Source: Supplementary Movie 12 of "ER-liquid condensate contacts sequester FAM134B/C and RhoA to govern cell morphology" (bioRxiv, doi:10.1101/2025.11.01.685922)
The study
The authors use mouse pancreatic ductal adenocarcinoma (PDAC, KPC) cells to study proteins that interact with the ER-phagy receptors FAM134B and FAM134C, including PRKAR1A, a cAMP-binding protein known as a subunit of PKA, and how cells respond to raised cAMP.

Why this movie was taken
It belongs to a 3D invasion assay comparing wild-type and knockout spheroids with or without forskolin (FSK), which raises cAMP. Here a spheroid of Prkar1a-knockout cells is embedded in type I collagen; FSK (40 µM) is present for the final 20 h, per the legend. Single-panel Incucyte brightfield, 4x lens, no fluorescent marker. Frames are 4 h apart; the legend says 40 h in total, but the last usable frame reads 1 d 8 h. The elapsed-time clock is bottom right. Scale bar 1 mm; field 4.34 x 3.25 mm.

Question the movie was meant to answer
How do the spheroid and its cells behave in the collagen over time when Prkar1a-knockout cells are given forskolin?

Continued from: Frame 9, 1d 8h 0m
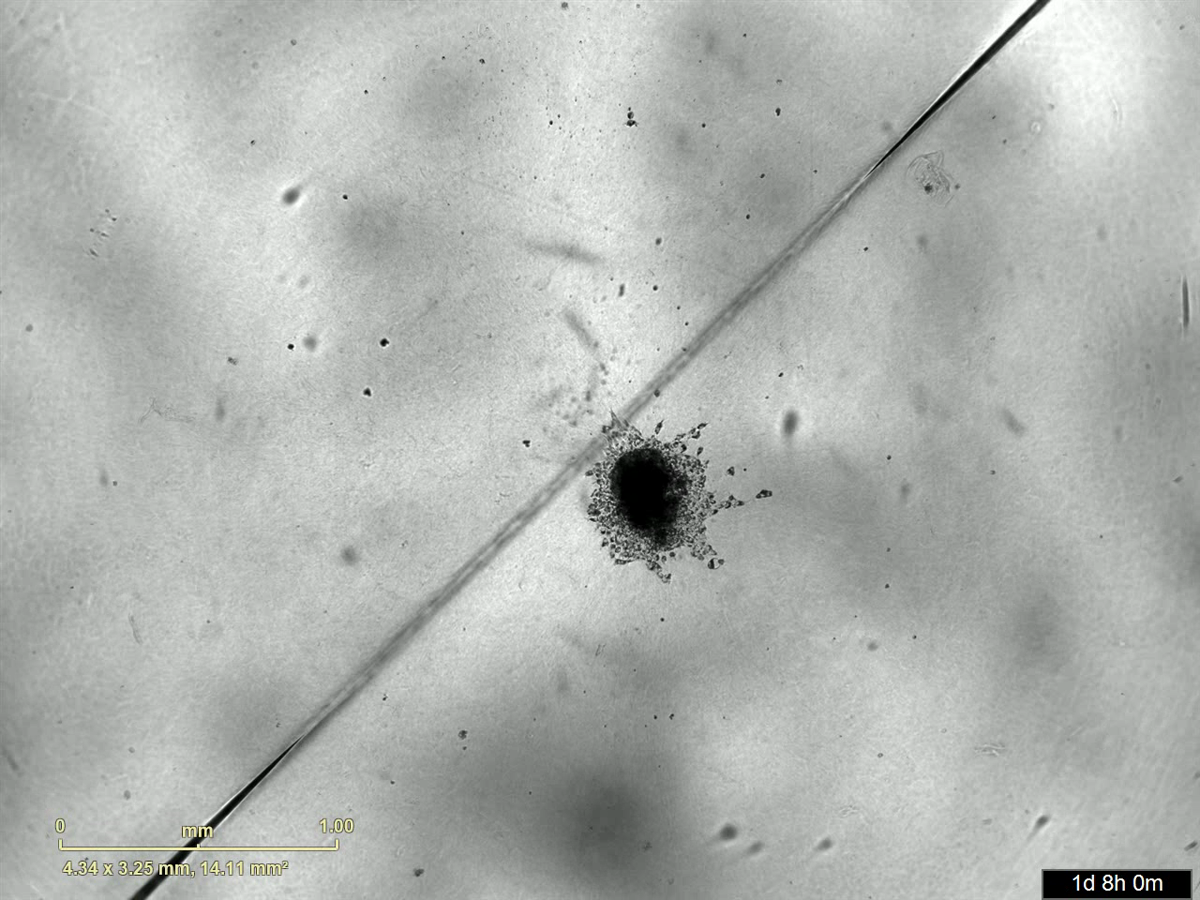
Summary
PRKAR1A-deficient pancreatic cancer cells begin as a compact, opaque aggregate in collagen and progressively disperse into it. From 4 to 8 h, the aggregate compacts slightly and rim cells send short, apparently reversible protrusions into the gel. By 12 h the rim is loosening; by 16 h, spindle-shaped cells and a first chain have left it. By 20 h, some cells lie in clear collagen, with leaders about 0.25 mm from the core. At 24 h, followers fill beaded strands on one flank and a rounded cell lies free beyond the blunt end, from where it keeps moving outward through the gel. At 28 h, the blunt-end cells cluster and the upper strand breaks. By 32 h, pointed cells extend again and a leader lies about 0.3 mm from the core. In the 36 and 40 h frames the leading file breaks away and reaches beyond 0.4 mm. Spheroid plus attached fringe grows from about 0.08 mm² at 8 h to 0.13 at 20 h, 0.18 at 32 h and 0.25 at 40 h while the dense core shrinks after 20 h, so the spread comes largely from cells leaving the mass, although division may contribute. The gel's sliding and turning was not cell migration.

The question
The movie answers this partly. Prkar1a-knockout cells invade collagen as a mixture of single cells and loose strands before forskolin, which is due near 20 h of a 40 h clock, and keep spreading through the following 20 h without a visible halt. In the paper's other single examples, untreated wild-type cells advance as cohesive, sheet-like prongs, forskolin-treated wild-type cells as many separate cells, and forskolin-treated Fam134b/c-knockout cells as a cohesive spiky sheet. The Prkar1a knockout lies between, with a loose, cell-by-cell fringe but few cells far away. These examples cannot isolate the drug or PRKAR1A: spheroids differ in starting size, no untreated knockout movie is provided, and the treated wild-type example is already scattered at 16 h, before the scheduled drug. Other PDAC lines migrate and invade less when forskolin plus a phosphodiesterase inhibitor raises cAMP (PMC3898478), so an untreated knockout with replicates is the key comparison.

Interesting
First, longer strands form mainly on one flank and break, refill and reform. Cells may share collagen tracks with only weak junctions. I am fairly confident of the strands, less of the cause. Fibre imaging with E-cadherin labelling and single-cell tracking, plus protease or ROCK inhibition, would test it.

Second, large rounded bodies with clear centres sit in the rim by 20 h; one of that size is free at 28 h and one caps a short strand at 32 h, perhaps the same. They could be vacuolated cells, small clusters around a lumen, or dying cells. Confidence in their identity is low to moderate; confocal membrane, LAMP1, polarity and viability markers would separate these.

Third, gel particles draw in by about 15-40 µm in most 4 h intervals, yet in the first 32 h those over 1 mm away move at least about as far as nearer ones, and from 12 to 16 h they move outward. Long-range fibre tension and gel-wide shrinkage or swelling probably both act, so this movie is weak evidence for cell traction. Cell-free gels and ROCK inhibition would separate them. Confidence in the displacement is high, in its cause low.

